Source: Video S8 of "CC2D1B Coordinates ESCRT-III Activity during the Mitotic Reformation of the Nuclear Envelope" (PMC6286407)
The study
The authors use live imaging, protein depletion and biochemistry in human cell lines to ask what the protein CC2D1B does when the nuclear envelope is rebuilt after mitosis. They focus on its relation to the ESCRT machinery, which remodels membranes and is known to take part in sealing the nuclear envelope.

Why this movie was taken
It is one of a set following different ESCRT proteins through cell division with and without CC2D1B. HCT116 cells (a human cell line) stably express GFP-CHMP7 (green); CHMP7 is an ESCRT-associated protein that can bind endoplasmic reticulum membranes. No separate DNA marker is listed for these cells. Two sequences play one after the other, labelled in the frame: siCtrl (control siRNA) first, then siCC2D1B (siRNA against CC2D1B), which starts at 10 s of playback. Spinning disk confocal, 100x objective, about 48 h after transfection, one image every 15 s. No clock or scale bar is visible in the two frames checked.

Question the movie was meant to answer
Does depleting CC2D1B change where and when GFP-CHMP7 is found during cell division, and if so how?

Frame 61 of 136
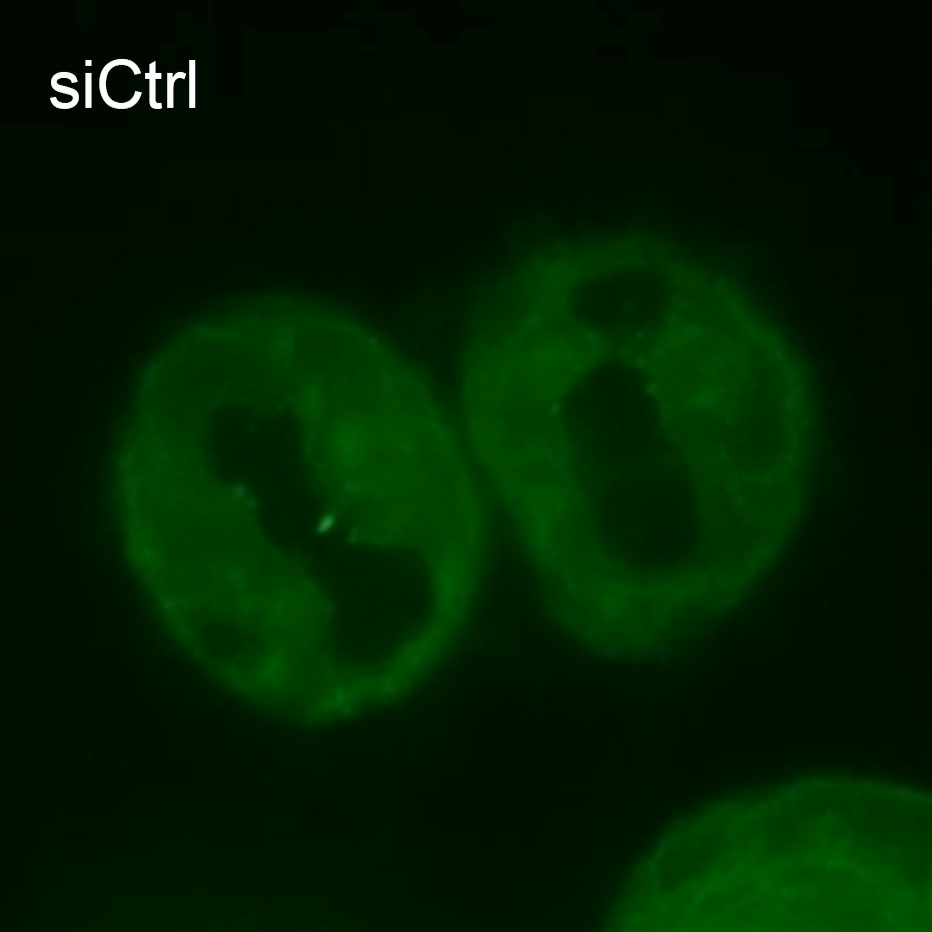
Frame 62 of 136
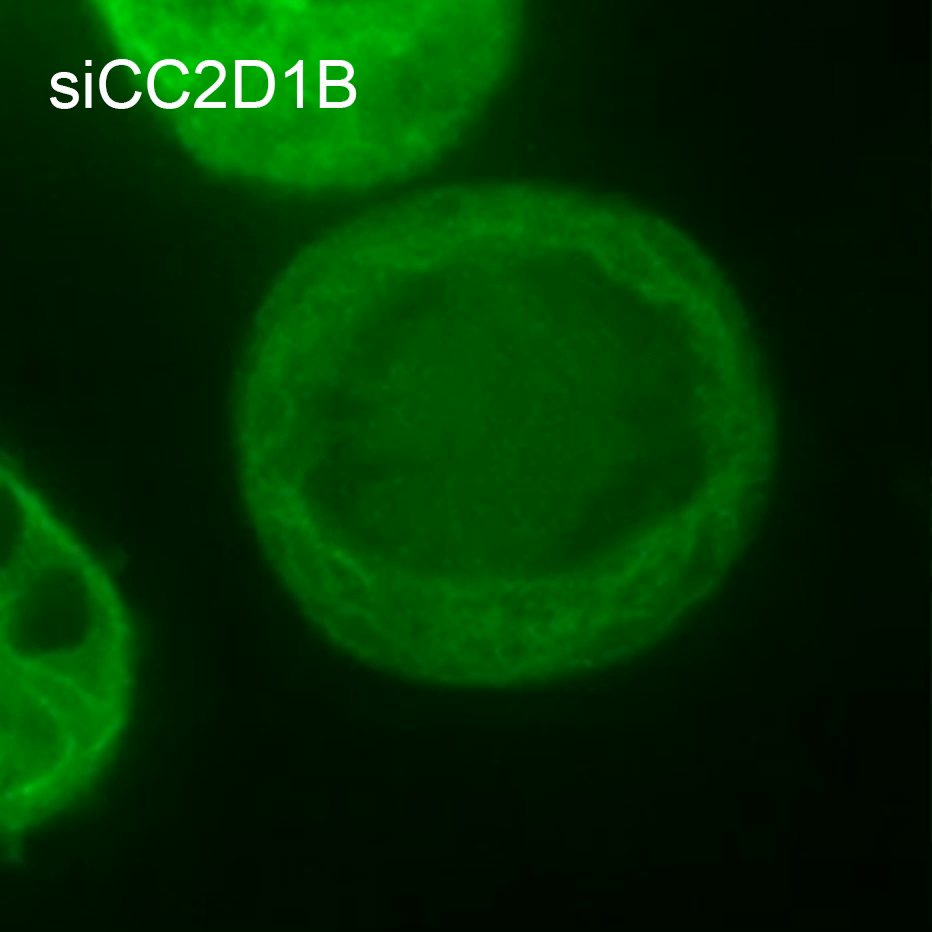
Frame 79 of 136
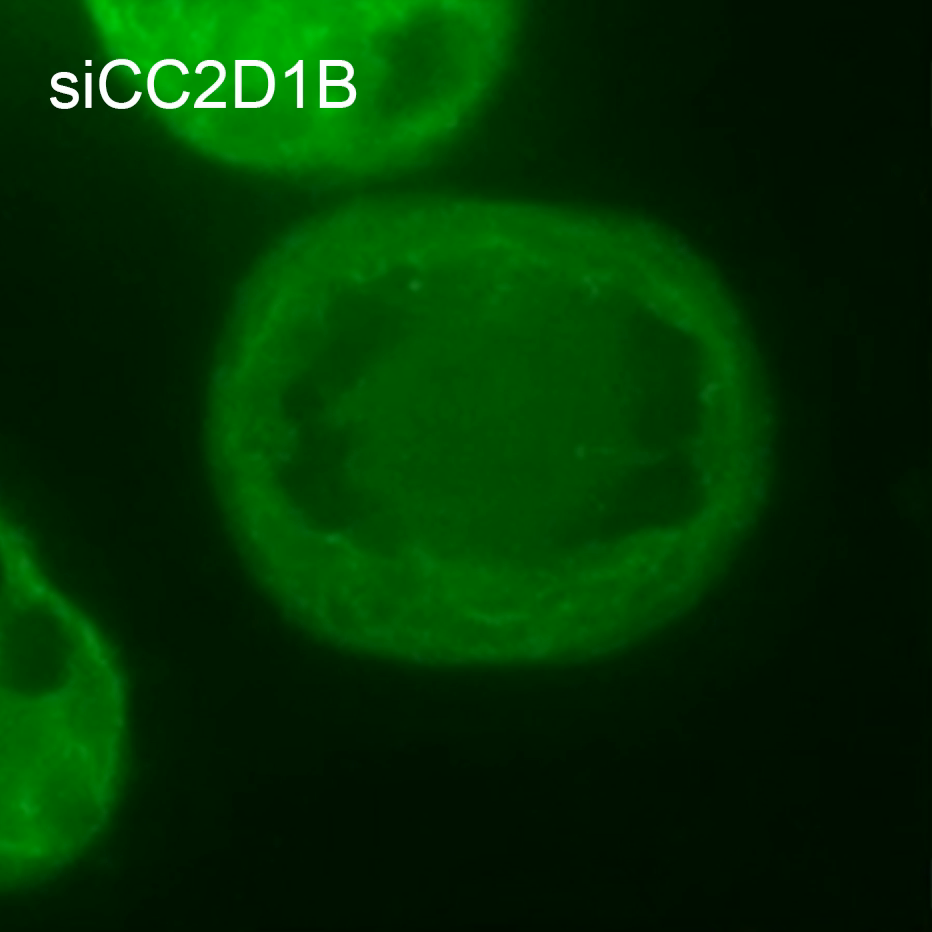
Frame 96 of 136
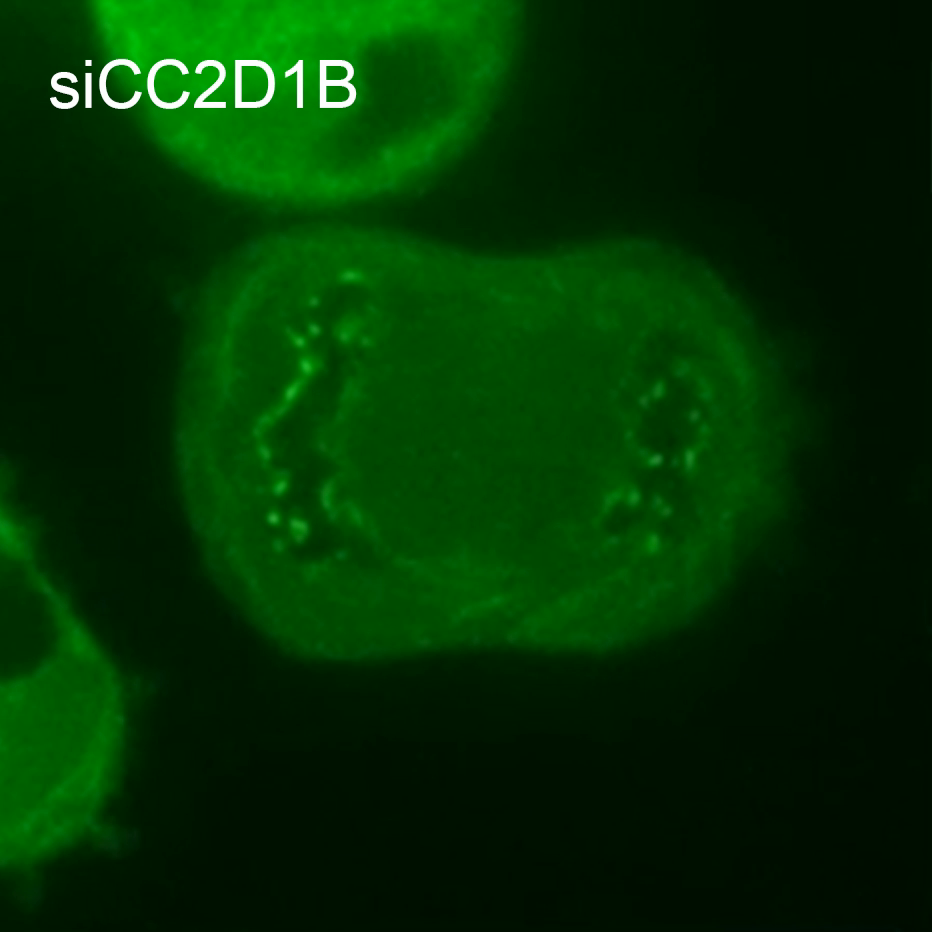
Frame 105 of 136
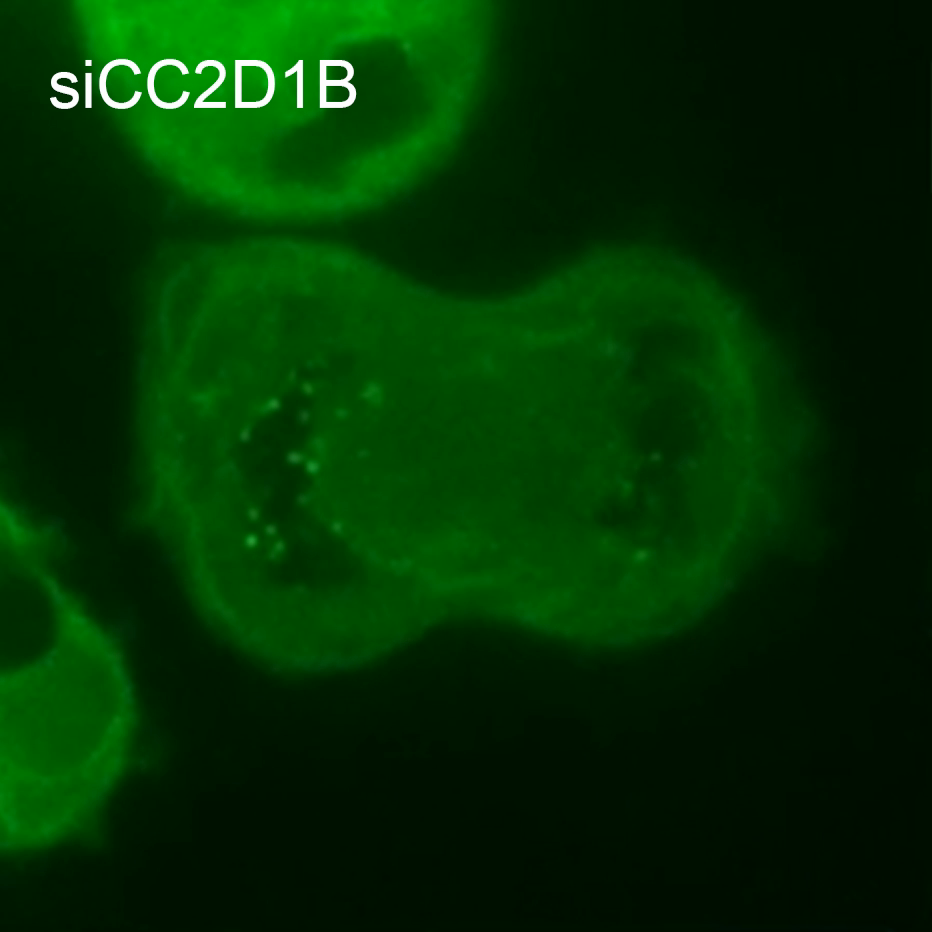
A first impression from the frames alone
CHMP7-bearing membrane may enclose chromatin lobes before the chromosomes compact into a smooth disc. Seen: control chromatin is already a narrow, sharp-edged plate when foci appear (16-20). The depleted masses still have ragged, comb-like midzone edges when dots appear (78-82), and by 89-101 foci surround small separate GFP-excluding lobes in the right-hand mass. Established: chromosomes normally cluster into one mass so that a single envelope forms, and failure can give lobed or multiple nuclei. Inference: CHMP7 assembly here may overtake chromosome clustering and place membrane between chromosomes. An oblique section through a folded plate could look the same, and the control also had faint streaks in its chromatin early on.

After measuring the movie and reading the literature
Ragged CHMP7-ringed chromatin: chromosome gathering looks normal elsewhere
In the one filmed cell lacking CC2D1B, the chromosome shadow is somewhat wider and later looks more broken when the membrane-sealing protein CHMP7 arrives, but in sister movies with labelled DNA every chromosome mass (16 of 16, with or without CC2D1B) was already one gathered piece when other sealing-related proteins appeared.

When a human cell divides, its chromosomes gather into a disc and membrane closes around it, with CHMP7 helping to seal the holes. The first reader proposed that without CC2D1B, CHMP7 arrives before the chromosomes gather and places membrane between them.

The direct test cannot be run: this cell line has no DNA label, only one depleted cell is shown, and no movie combines DNA, CHMP7 and membrane in three dimensions. What follows is indirect.

Seen in Video S8: at first foci the right depleted mass is 96-105 px wide and rougher, against 80-82 px in the control, and foci later outline two small lobes. The control is toothed earlier and later forms beads with foci at the necks. The automatic ring score peaks at one lobe in all four masses, while pieces peak at 5 and 4 in control and 3 and 7 in depleted. Foci themselves cut the dark shadow, so these pieces need not be chromosome groups.

In DNA-labelled movies of CHMP4B, CHMP2A or Spastin, all 16 chromosome masses from eight cells were one connected piece at focus onset. Their area was 1.00-1.09 times the minimum in controls and 1.00-1.17 in depleted cells; roughness overlapped. Three of eight masses in each condition split later. In one HCT116 and one HeLa cell per condition, ER membrane lies mainly around the outside of the plate.

Several results point the other way. Area ratios lean slightly higher after depletion. One depleted mass in mmc11 kept a gap at one end in 18 of 35 frames, longer than any control. The S8 shadow, unlike DNA, is still two to nearly four times its minimum at onset, most in the depleted right mass. One depleted plate has a poorly resolved interior in the ER movie.

I favour foci on a lumpy plate cut in one plane, in a cell where sealing proteins come early (about 70%; geometry inferred). Cause is untested. Foci before gathering is not supported in four of four depleted DNA-labelled cells; a weaker role in deepening clefts stays possible at about 10%.

The paper already reports early CHMP7 (Fig 4), less complete closure (Fig 5), more invaginated and multilobed nuclei (Fig 1G) and microtubule tunnels (Fig 7). Membrane entry between chromosomes is a known failure kept in check by BAF, as reviewed in PMC7289584. Little is left as new.

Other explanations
1. CHMP7 overtakes chromosome gathering and membrane enters between chromosomes (first reader). For: points a, b, d and e above. Against: 16 of 16 DNA masses connected and nearly minimal at onset; equal numbers split later (3 of 8 each). About 10%. Untested for CHMP7.
2. Plate shape or mild mis-segregation peculiar to this cell. For: n = 1; a trailing arm in the mmc12 depleted cell and a near-detached lobe in the mmc12 control. Against: nothing decisive. About 25%, can act together with the main explanation.
3. Persistent microtubules notch the disc and leave lobed nuclei, as the paper proposes. For: notches on the midzone side and the final two-lobed left nucleus. Against: controls are toothed too, and S8 has no tubulin channel. About 15% as a contributor; untested here.
4. A slow furrow makes chromatin events look early: closure at about frame 27 (control) and 126 (depleted), ingression roughly 22 versus 42 frames (threshold-dependent, one cell each). It could explain some timing, not lobes.

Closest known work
PMC6286407 (source, opened): same cells and protein; reports early ESCRT, incomplete emerin closure and lobed or invaginated nuclei. It does not ask whether chromosomes have gathered.
PMC7289584 (review, opened): says BAF restricts membranes to the surface of the chromosome mass and prevents infiltration between chromosomes. Same kind of failure; no CC2D1B timing claim in the passages read.
PMC8324300 (opened): CDK1 phosphorylation restrains CHMP7; CHMP7 usually assembles around the perimeter of the chromatin mass. Same protein and timing question, different regulator.
PMC7773337 (opened): LAP1 excess leaves membrane on mitotic chromatin and gives abnormal nuclei. Same outcome class, different cause.
PMC12607486: abstract only.
Nearest is the source paper. Left as new: only the untested idea that early CHMP7 precedes chromosome gathering; a modest negative (16 of 16 masses gathered at onset) is my measurement.

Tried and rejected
Fixed-threshold shadow segmentation leaked into the cortex and failed for the left depleted mass; replaced by boxes with half-depth thresholds. First DNA script returned nothing; rerun summed over both masses at reduced sampling, then per mass with a defined onset, 30% of the rise to peak foci. Shadow solidity and piece counts after onset were rejected as tests because foci cut the shadow. The mmc11 depleted furrow width was unreliable and not used. 'Foci are on time by chromosome separation' was rejected for S8. My earlier statement that roughness in controls was 2.2-3.0 is replaced by per-mass values, 2.2-3.2. 'Artefact' refers to the fragmented look; it is inferred, not proven.

